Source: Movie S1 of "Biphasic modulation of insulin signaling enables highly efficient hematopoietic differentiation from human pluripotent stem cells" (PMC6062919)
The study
The authors differentiate human pluripotent stem cells (H1 embryonic stem cells and induced pluripotent stem cells) as a feeder-free monolayer on Matrigel over 8 days, and test what insulin signalling does at different stages on the way to endothelial and blood progenitor cells.

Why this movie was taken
It is part of the basic description of the protocol. Cells received BMP4, then BMP4 plus the GSK3 inhibitor CHIR99021, to day 3; were replated with VEGF and FGF2 to day 5; then had the TGF-beta inhibitor SB431542 added. Filming was on day 6. The movie is a single greyscale transmitted-light field without fluorescent markers, labels or clock. The line filmed is not stated; the accompanying text suggests medium with insulin, but this is not explicit for the movie. Frame interval, total duration and scale are not given.

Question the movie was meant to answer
How do individual cells in the culture behave at this stage, in shape, division and position, and can any change of cell type be followed directly?

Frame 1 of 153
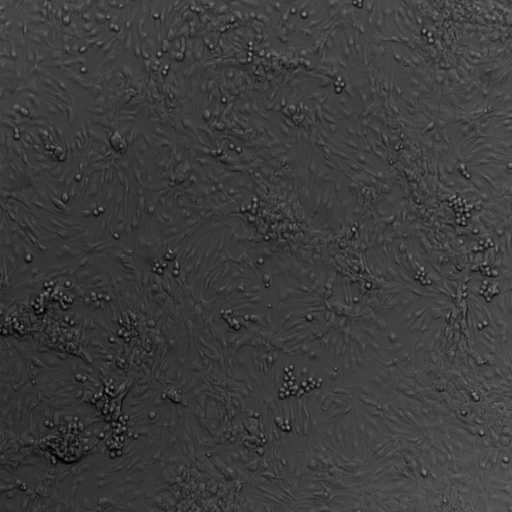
This day 6 culture is already a mixed population: a nearly continuous adherent sheet with small, round, refractile cells on it, many in grape-like clusters. In the sheet, spindle-shaped cells lie in aligned streams and swirls, between patches of denser, more compact cells.

BMP4 and then Wnt activation through GSK3 inhibition push pluripotent cells into mesoderm, and VEGF and FGF2 favour endothelial and blood-forming progenitors. In a closely related monolayer protocol, round semi-adherent cells emerged from endothelial-like cells within 12 hours of VEGF, FGF2 and SB431542 and formed clusters by 24 hours (PMC7659123). That step is endothelial-to-haematopoietic transition: flat cells of haemogenic endothelium loosen their junctions, round up and become weakly attached blood progenitors.

The round cells have the form expected of such progenitors, and several clusters sit on or beside compact patches, which would fit local production and division there. That is a guess: without markers, endothelium cannot be told from mesenchyme here, and a lone round cell could equally be in mitosis or dying. Clusters could also form by loose cells gathering.

One frame cannot separate these. The movie can test whether a flat cell rounds up and stays round, divides and re-spreads, or breaks apart, and whether clusters grow by division, by new emergence or by migration.

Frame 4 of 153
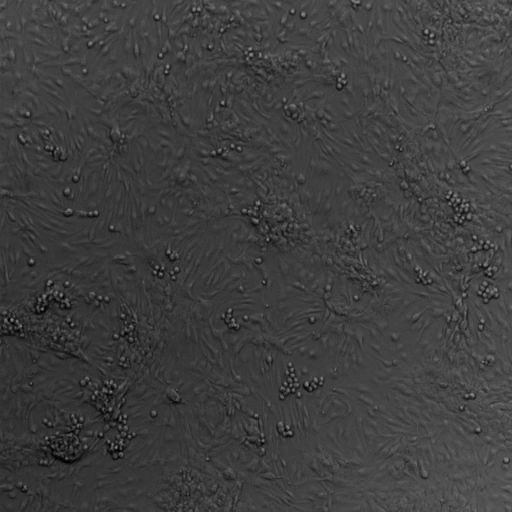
The round cells stay in much the same places over these few frames, so they are probably tethered to the sheet rather than floating free. They still rearrange: one large cluster over the spindle-cell streams parts into two groups without an obvious burst of new cells, and the small groups change packing. Cluster shape can therefore change by movement alone, and is not by itself evidence of division.

A candidate rounding event appears left of an isolated round pair. A tapered cell in the sheet, just below an oval neighbour, shortens and becomes a bright, compact body by frame 3, still round in frame 4. Its actin cortex has probably contracted as its adhesions weakened. It looks larger than most clustered cells, which fits mitotic rounding at least as well as endothelial-to-haematopoietic transition. The next frames should decide: two re-spreading daughters would mean division, and lasting roundness would favour transition.

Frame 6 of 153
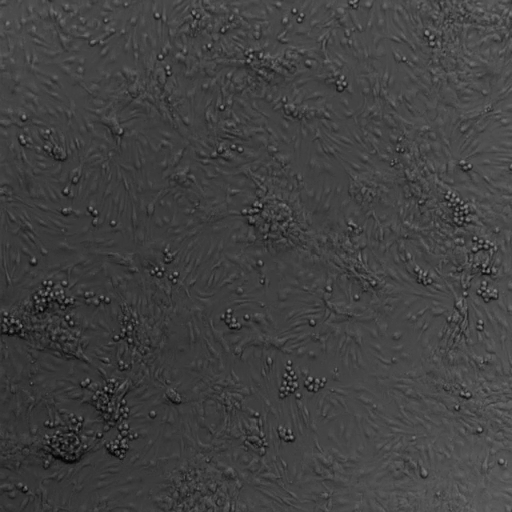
The rounding event is starting to look more like division than lasting transition. The candidate cell stays large and round through frame 5, but by frame 6 it has given way to a smaller bright body with a dimmer lobe pressed against it. Two daughters flattening after cytokinesis would look like this, but so would a single cell re-spreading unevenly. No cleavage furrow is resolved, so division is only probable. The oval neighbour just above has meanwhile rounded up and moved next to another round cell, so a partly raised cell can also become more compact here.

A much larger bright body higher in the same region shows the reverse. Between frames 4 and 5 it collapses into a low, star-shaped cell, with one small round body left at its edge. An adherent cell, or a small knot of them, has probably re-spread, so large rounded bodies in this sheet need not be blood progenitors.

The small round cells behave differently, staying round while changing neighbours. The nearby pair becomes a loose group of three, though the third may be the dim body already beside them rather than a new daughter. Close by, a lone cell loses a short side process as it shifts slightly, which suggests active crawling. The arc-shaped cluster beside the dense patch fills its hollow, probably by inward movement, though emergence from beneath cannot be excluded.

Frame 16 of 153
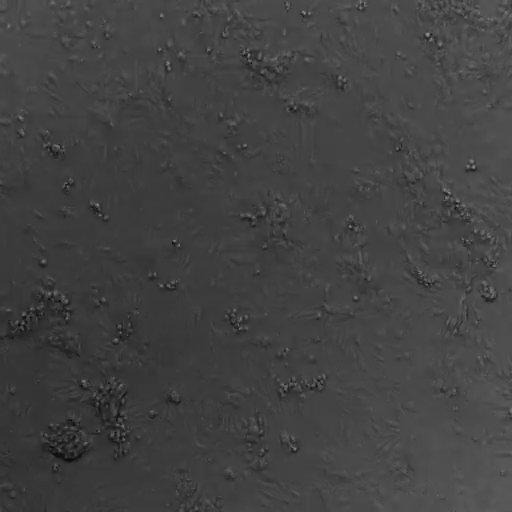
The round cells are gathering and re-sorting on the sheet, which makes migration and adhesion the best-supported causes of cluster shape here. Over the spindle-cell streams, a few cells leave the tip of one of the two parted groups by frame 11 and form a small group of their own, while the rest spread sideways until the two groups meet as one band at about frame 16. Beside the dense patch, the arc and its neighbouring cluster become linked into a nearly continuous row, while the large aggregate below draws in its fringe of round cells and becomes more compact. Weakly attached cells that crawl and stick to each other on contact would behave this way, though the movie does not show which adhesion molecules act. Some local division could still be hidden in the packed groups.

The former rounding candidate strengthens as a division of a sheet cell. It is two touching bodies from about frame 8 to frame 13, and both then flatten into a faint, low form by frame 16, while small round cells beside it stay distinct. That sequence of rounding, two bodies and re-spreading is what mitosis of an adherent cell would give, although no furrow is resolved.

Sheet detail fades across the whole field, probably through focus or image-quality loss, so it should not be read as cells detaching or dying.

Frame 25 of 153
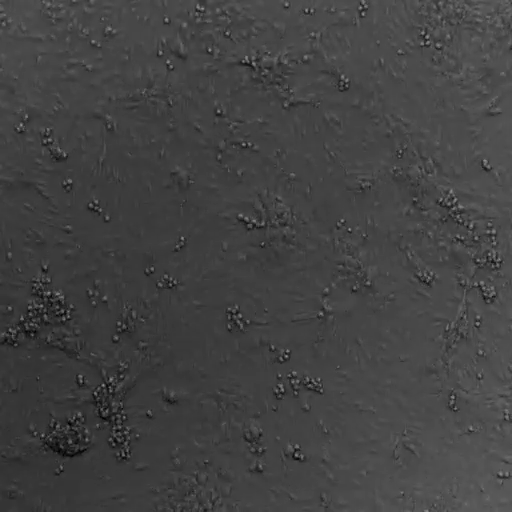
The round cells are still gathering, and what looks like growth beside the dense patch is better explained by merging. The arc thickens into a broad, roughly triangular mass, but it does so as the cluster next to it joins and as round bodies scattered over the patch itself disappear from view. The number of round cells that can be picked out over mass and patch at frame 25, about 45 to 50, is no higher than in the first sharp frames. Sharper focus after the fading also makes cells easier to see. The neighbouring column extends upward and its cells become easier to separate, again without clear evidence of new ones. Division or release from the sheet could be hidden inside these groups, but neither is needed.

Cell contacts stay dynamic. The band over the spindle-cell streams opens into smaller groups again, and the trio at the far side becomes a pair that has shifted along the sheet. The large aggregate's compaction was not lasting: round cells now bulge from its upper rim, as if loosening from the core or multiplying there.

Sheet texture has partly returned, supporting the earlier reading that its fading was optical rather than cell loss.

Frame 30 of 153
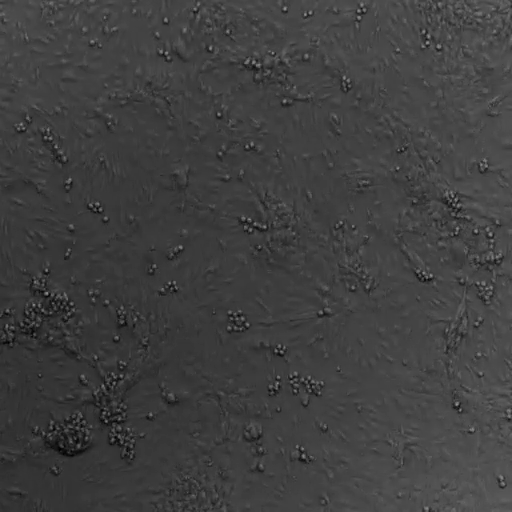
The round cells mainly re-sort over this interval, with no clear rise in number. The broad mass beside the dense patch holds together at first, then opens by frame 30 into smaller groups with bare sheet between them. The column pinches into an upper and a lower group from about frame 27. Opposite behaviour occurs over the spindle-cell streams, where a loose cluster tightens into a rosette by frame 27 and stays so. Contacts between these cells are therefore probably weak and readily exchanged, which supports the reading that the broad mass formed by packing rather than growth.

Elongated sheet cells form cords that converge on the column, and from frames 27 to 28 a few round bodies become distinct along them. They could be cells emerging from the cords or loose cells crawling along them as tracks. No flat cell is seen rounding up there, and the sharpening sheet detail could also have revealed bodies already present.

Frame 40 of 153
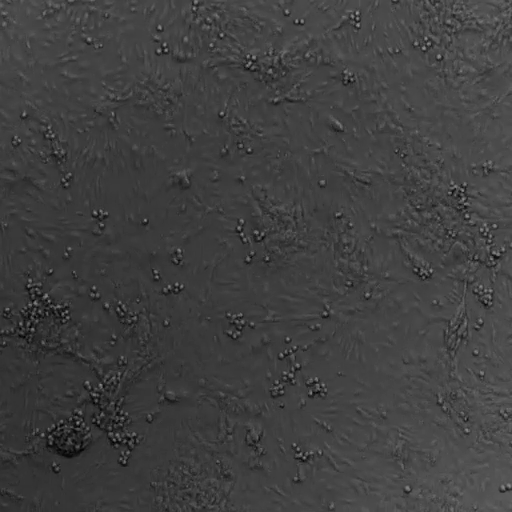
The round cells now mostly open up their clusters into chains, which fits motile cells with short-lived contacts. Over the spindle-cell streams, the rosette loosens from about frame 35 and becomes ragged by frame 40, so its earlier stability was temporary. Below it, the band and a small neighbouring group spread into a branching chain. Beside the central compact patch, one cluster separates into several small groups, while the broad mass near the column draws together again. Re-sorting explains these changes without requiring new cells, although division could be hidden within them.

Two events in the sheet are worth following. In the streams on the far side of that patch, a dim, broad cell becomes a compact, refractile spindle between frames 35 and 40, probably by contracting and partly releasing its adhesions; it has not rounded fully. Below it, a lone round cell appears abruptly at frame 39, where only a dim, irregular trace lay at frame 38, and faint threads run up from it as if from a cell that has just pulled in. It is wider than most free round cells later in the movie, by roughly a third, which suits mitotic rounding of a sheet cell better than arrival of a small loose cell, though emergence remains possible.

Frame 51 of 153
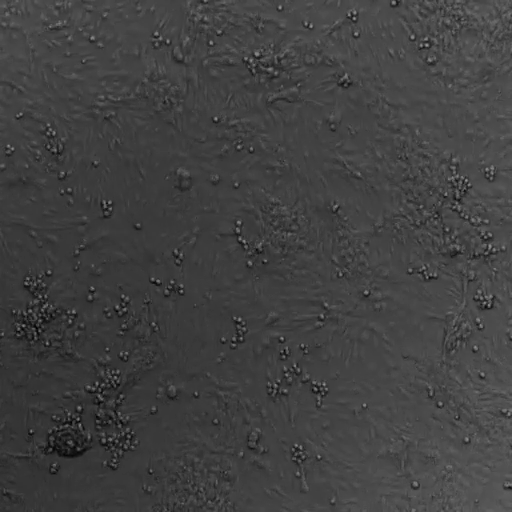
The round-cell population probably grows along the far-side compact patch. Its upper cluster roughly doubles in visible area by frame 49, while small round bodies also become distinct over the patch. By frame 51 a chain of cells links this cluster to the group below, so migration may supply part of the increase. Division or emergence from the patch could supply the rest; no furrow or flat-to-round conversion is resolved there.

The lone round cell flagged earlier now looks like a sheet cell in mitosis. At frame 41 it is two touching bodies, and by frame 42 both are gone from view among faint, low sheet cells. Rounding, splitting and rapid re-spreading of two daughters explains this best, though two loose cells leaving together cannot be excluded. It is not a lasting change of cell type. The compact spindle in the streams dims from frame 42, and from about frame 45 a small round body sits at its lower end. This could be uneven division, a shed bleb or a loose cell stopping there.

Elsewhere contacts keep exchanging: a lower chain tightens into a rosette, while the cluster beneath the patch flattens into a row.

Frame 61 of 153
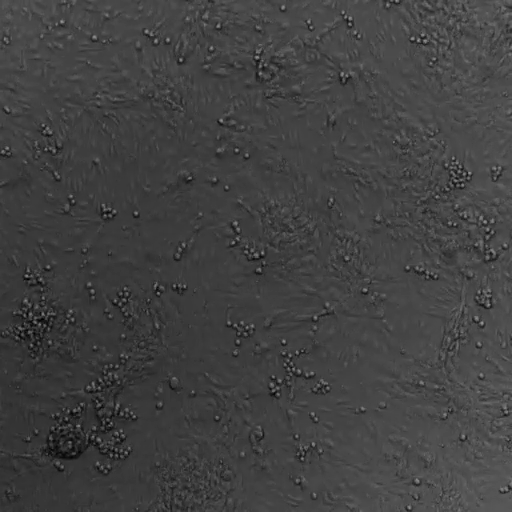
The round cells keep exchanging partners, so cluster membership here is clearly temporary. Beyond the column, a pair and a neighbouring cluster line up by frame 54, then separate into two differently composed groups, suggesting cells transferred between them. The lower part of the column contacts the large aggregate and sheds a small group, while the rosette over the streams loosens. On the far-side patch the upper cluster becomes more compact and its link to the group below breaks; no clear further growth is seen, so the earlier increase may partly reflect gathering.

Larger, lobed bodies behave differently. One above the central region gives way from about frame 56 to a low, elongated form with a small round body at its edge, which fits re-spreading, perhaps after division. Another beside the column becomes smoother and smaller by frame 61, probably by retracting blebs or shedding fragments. Their size and changing outline fit stressed or temporarily rounded adherent cells better than settled blood progenitors, but their fate is unresolved.

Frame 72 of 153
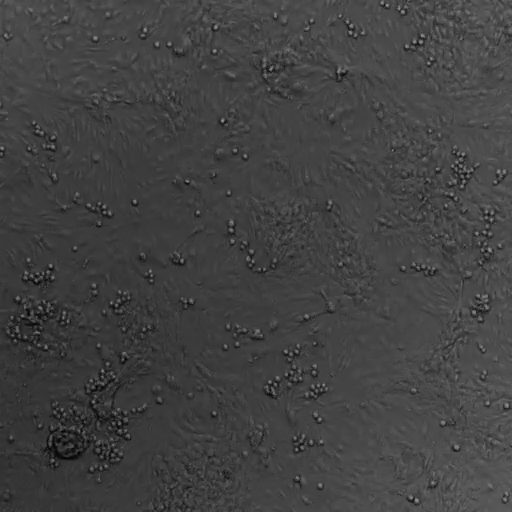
One flagged case now resolves: the smooth, enlarged body beside the column flattens from about frame 65 and merges into the sheet by frame 70. This supports re-spreading of a temporarily rounded adherent cell over emergence of a blood progenitor; no pair of daughters is resolved.

A better candidate for emergence lies in the spindle-cell patch above the column. Elongated, refractile cells stand out around frame 65, and by frame 72 several small round bodies lie there, just below an existing cluster. Some may have rounded up locally, but cells moving down from that cluster would look the same, and no single conversion can be traced.

Elsewhere the round cells re-sort. The broad mass opens around bare sheet, the branching chain breaks into compact groups, and cells beside the central patch string out along its border, perhaps guided by it. Below the emergence candidate, sheet cells form a sharper arched cord beside the column, probably under tension, while the ladder-like bundle in the far-side streams loses its outline, as if relaxing or spreading.

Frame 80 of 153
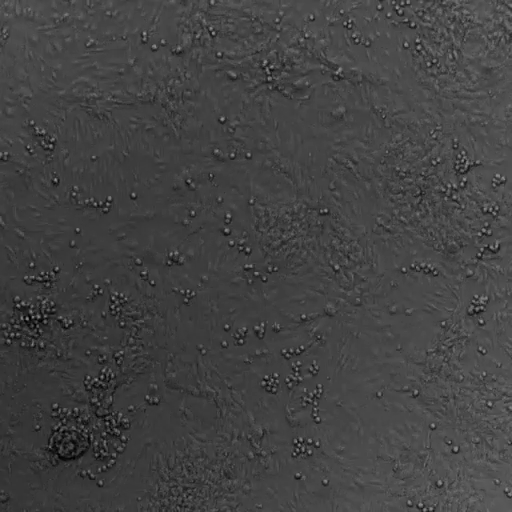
The round cells continue to swap partners, and crawling and brief adhesion explain most of what changes, though their number is now creeping up. Over the central streams about 50 can be picked out, against about 40 at frame 51. The cluster beside the large aggregate opens around bare sheet from frame 75 and, by frame 80, trails an arc of cells beneath it. Between frames 74 and 76 a cell crosses from the tip of the column's side arm to an isolated round cell below a dim body, and fine strands then span the gap behind it, as a retraction fibre would. Over the central streams, a cluster and the pair below it join into a chain, while the string along the central patch breaks up.

The emergence candidate above the column weakens: its small round bodies no longer stand out as a group by frame 80, and elongated cells occupy the site. A different cell in the upper streams becomes more interesting. A slender sheet cell, flat around frame 64, has been thickening since about frame 68, and by frame 80 it is a short, refractile oval. It has probably contracted and loosened its adhesions, as before either mitosis or endothelial-to-haematopoietic transition.

A branched cell below the central patch loses its upper process late in the interval and broadens into a dim oval, but keeps the process that reaches a round cell. The arched cord also fades, as if tension has eased, though a focus change could contribute.

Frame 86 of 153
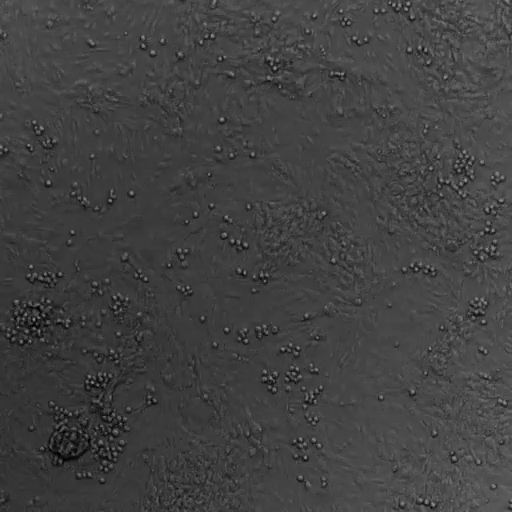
A lone round cell in the upper streams now gives a good division candidate. It is single and unaccompanied through frame 85, and at frame 86 a smaller body is pressed against it. Just below, the sheet cell that contracted into an oval stays compact and refractile, drawn out at one end into a tapering process, so it is still anchored.

The other round cells keep re-sorting in mixed directions, as expected of crawling cells with weak contacts. The broad mass, loose and ragged at frame 80, draws in its fringe to form a compact rosette by frame 86. The cluster beside the large aggregate fills much of its bare centre, while its trailing arc breaks off as a few separate cells. In the column, round cells thin out below the upper group from about frame 83, exposing elongated cells that bridge the gap. These cells were probably already beneath, so this is not evidence of conversion.

The dim body near the column's side arm continues to fade and shrink, probably by flattening. The round cells below it are those that gathered there earlier, not products of its shrinkage. The strand between them and the cell at the arm's tip persists, which fits a retraction fibre left by the cell that crossed. A similar strand joins a lone round cell to a small group above the column, so some round cells probably stay tethered while moving.

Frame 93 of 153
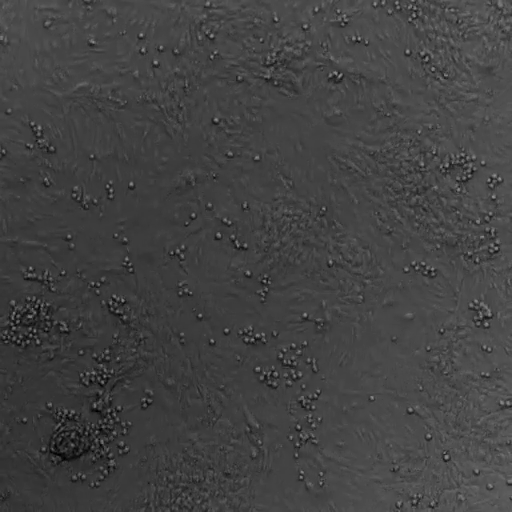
The division candidate in the upper streams holds up: the lone round cell is two equal, touching round bodies from frame 87, and both stay round and together to frame 93. A weakly attached round cell has very probably divided, with daughters that keep its form.

Below it, the contracted sheet cell may be completing a change of shape. It is a small compact body by frame 90, fades at frames 91 and 92, and a round cell lies at the same spot at frame 93. The gap means that a loose cell could have arrived, but rounding of the sheet cell itself is the simpler reading.

Elsewhere the round cells trade neighbours. On the far-side patch, the upper cluster stays fairly compact through frame 91, then spreads by frame 93 into an arch around bare sheet, too quickly for division to be the main cause. The broad mass also loosens around its centre, so its rosette was another temporary packing. Over the central streams, separate groups link into a curved chain, and the two lowest clusters meet.

The strand at the column's side arm is now barely visible, leaving a small separate group. In the open sheet below the row of round cells, a low, refractile oval becomes distinct from about frame 91, out of a broad dim cell already there at frame 88. It may be thickening before division or emergence, but it has not rounded.

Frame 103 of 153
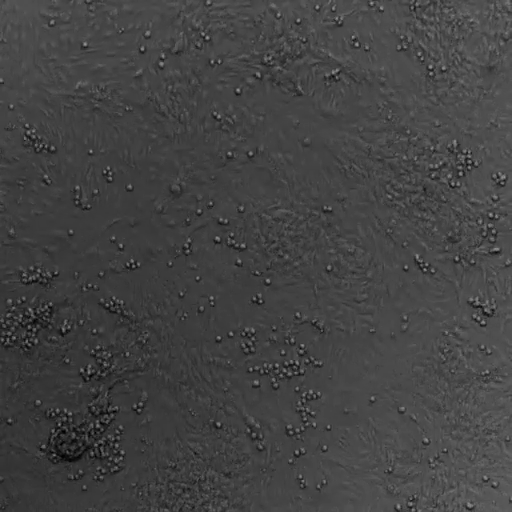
The cell that replaced the contracted spindle in the upper streams stays round, which makes it the strongest flat-to-round candidate so far. It shifts a short way at frame 94 and remains a compact round body, with a fine thread back to the sheet, through frame 103. That is far longer than the few frames taken by the sheet cell that split at frame 41, and it has not divided, so endothelial-to-haematopoietic transition fits better than mitosis. Its brief fading before rounding keeps this short of proof. In the dense sheet well below the far-side patch, a large round cell also appears at frames 93 to 94 and stays, with no loose cell seen approaching.

Division is seen again as well. A lone round cell in the upper sheet, single to frame 97, is two touching round bodies from frame 98. In the open sheet, the low oval dims at frames 98 to 99 and gives way to two small bodies by frame 100, which persist; division or fragmentation could explain that.

Round cells over the central streams rise to nearly 70, from under 60 at frame 93. A line of round bodies becomes distinct beside an elongated cell there, and they could be emerging or using it as a track. Below the upper streams, a large, dim body rounds up by frame 103, probably an adherent cell contracting. On the far side, the arch closes by about frame 98 and then loosens, while the central chain gathers into a band.

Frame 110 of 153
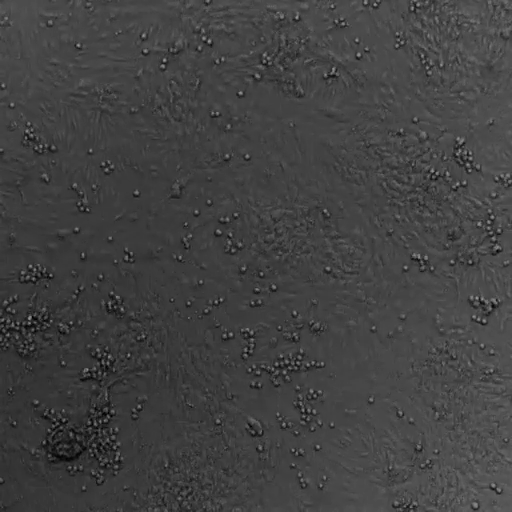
The elongated cell flagged in the lower central streams has contracted rather than clearly releasing blood progenitors. It is still a slender, tilted strand at frame 103, shortens by about frame 107, and by frame 110 is a compact, refractile body. Its lobed outline comes largely from the round cells that already lay along it and are now pressed against its lower side. The separate round cell below was the end of that line and has simply moved off since about frame 105. Loss of adhesion and pulling in of processes explains the shape change; the origin of the round cells is unresolved.

In the upper streams, the cell that rounded at frame 93 is still round and single at frame 110, and both daughters of the frame 98 division also stay round. The large, dim body below the upper streams becomes angular by frame 110, which supports temporary rounding. The two bodies from the open-sheet candidate drift apart but stay small, so division of a sheet cell is less secure there.

Elsewhere the round cells re-sort: the broad mass opens, its neighbour above the column draws into a rosette, and cells beside the large aggregate pack together. Any rise in number over these few frames is small.

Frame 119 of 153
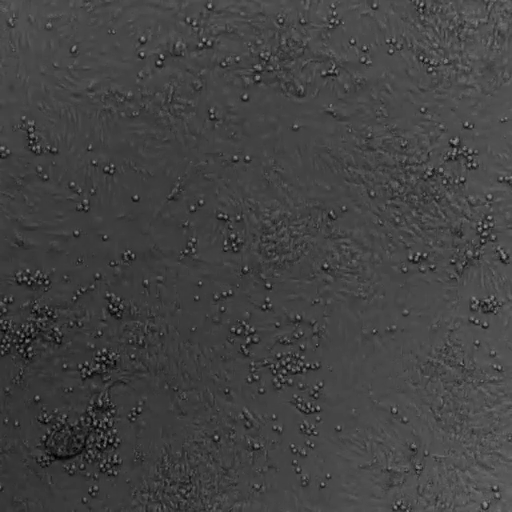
Local division now gains support from a small isolated group beside the column. It holds three round cells up to about frame 113 and five by frame 119, its lower cell passing through a lobed stage at frames 116 to 118, and no cell is seen to join. A dim body lies next to it, so one member could have come from there, but division is the best reading.

Two contracted bodies in the sheet appear to re-spread, which strengthens the case that large, bright bodies here are usually adherent cells in temporary contraction. The contracted cell in the lower central streams loses its compact, refractile form and by frame 119 is a lower, elongated shape. The angular body below the upper streams draws out into a narrow, tapered cell aligned with the sheet. Both probably rebuilt adhesions and relaxed cortical tension. The cell in the upper streams that rounded at frame 93 is different, because it is still round.

Small round cells stay round while exchanging neighbours. The central band packs into a thicker mass, the group above it gathers into a rosette, and the open arch below the far-side patch closes. Round cells also fill more of the gap above the column, over the elongated cells, while the arched cord persists. Local crawling can explain this; emergence from the cord cannot be excluded, but no flat cell is seen converting there.

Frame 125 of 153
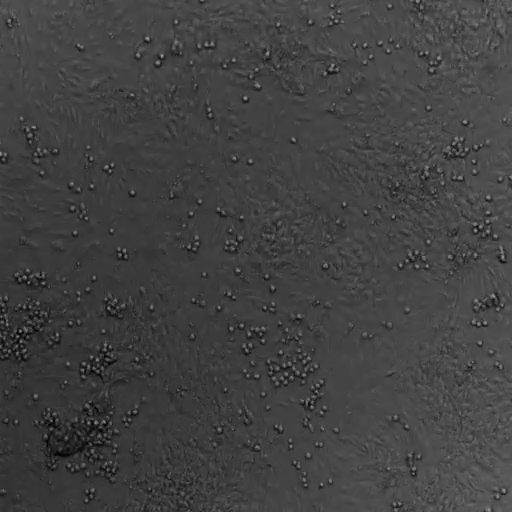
A flat cell rounds up in the open sheet to the far side of the central mass. It is a dim, low body beside a small round fragment or cell until frame 122, brightens at frame 123, and by frames 124 to 125 is a round body wider than most free round cells. Mitotic rounding is likely from its size, though emergence would begin in the same way.

The round cells continue to exchange contacts, with no clear rise in number over these few frames. The central mass opens from its packed form into a ring-like group around bare sheet, and the rosette above it splits into a short chain and smaller groups. Meanwhile the broad mass beside the dense patch closes up, and the far-side upper cluster tightens. Opposite changes at once fit local crawling and weak adhesion better than a culture-wide signal. Round cells also cover more of the large aggregate's dark core, through movement onto it or emergence from it.

A small round body becomes distinct at the outer tip of the arched cord by about frame 122 and stays there to frame 125. No cord cell is seen rounding up, and a loose cell stopping there is equally possible.

The elongated form left by the lower central cord persists, supporting re-spreading. The tapered cell below the upper streams looks shorter again, so its re-spreading was probably not a settled state.

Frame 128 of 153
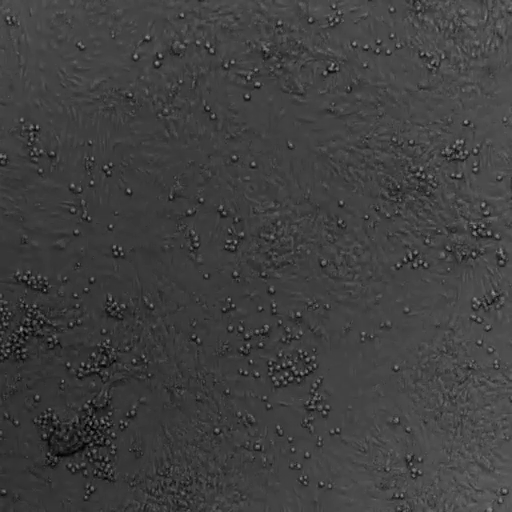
Two divisions now become visible within two frames. A lone round cell between the column and the central mass stays single through frame 126, lengthens at frame 127 and is two touching bodies by frame 128. With no loose neighbour of similar size approaching, division of a round cell is the best reading, although no furrow is resolved. In the open sheet to the far side of the central mass, the enlarged cell that rounded from a flat form is still single at frame 127 and two bodies, one above the other, at frame 128. Its rounding was therefore mitotic rather than a lasting change of type.

Farther out in the open sheet, a short, refractile spindle at frame 125 gives way to a compact round cell from frame 126. A similar round cell was close by until frame 123, so this is probably one motile cell switching between elongated and round forms, and rounding alone does not mark emergence.

The other round cells keep re-sorting: the central mass closes its ring into a compact block, while the broad mass parts around bare sheet. The body at the arched cord's tip stays round. The elongated form left by the lower central cord looks lobed again, so its re-spreading was probably not settled.

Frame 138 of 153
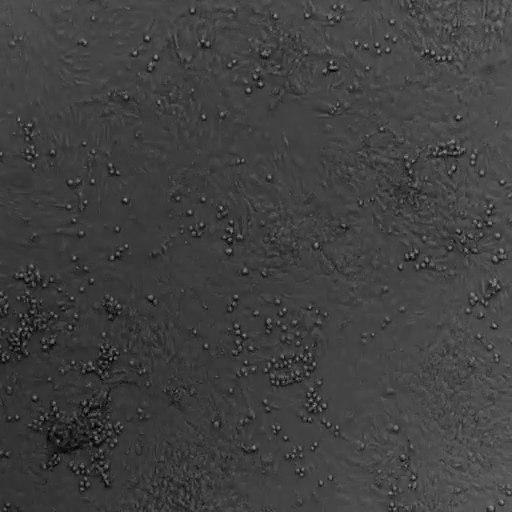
Daughters of different parents now take different forms. The two bodies between the column and central mass separate at frame 129 and can be followed as two round cells to frame 138, as expected of a dividing, weakly attached progenitor, though identity is unproven. A lone round cell above the central patch, single to frame 132, becomes two small round bodies at frame 133 that stay round and together. By contrast, the two daughters of the cell that rounded from a flat form grow dimmer and broader from about frame 134, as if settling back into the sheet. Round cells therefore probably make round cells, while mitotic sheet cells return to the sheet.

The far-side patch shows local gathering. Small round bodies scattered over it at frame 128 draw into a short chain at its upper edge by about frame 133, leaving a darker, barer core. The chain persists while the upper cluster flattens into a row and nearly meets it by frame 138. Crawling and brief adhesion explain this, although some cells could have emerged from the patch.

The motile cell farther out in the open sheet is round only to frame 130 and has lost that form by frame 131, so lasting emergence is not supported there. The central mass reopens into a ring.

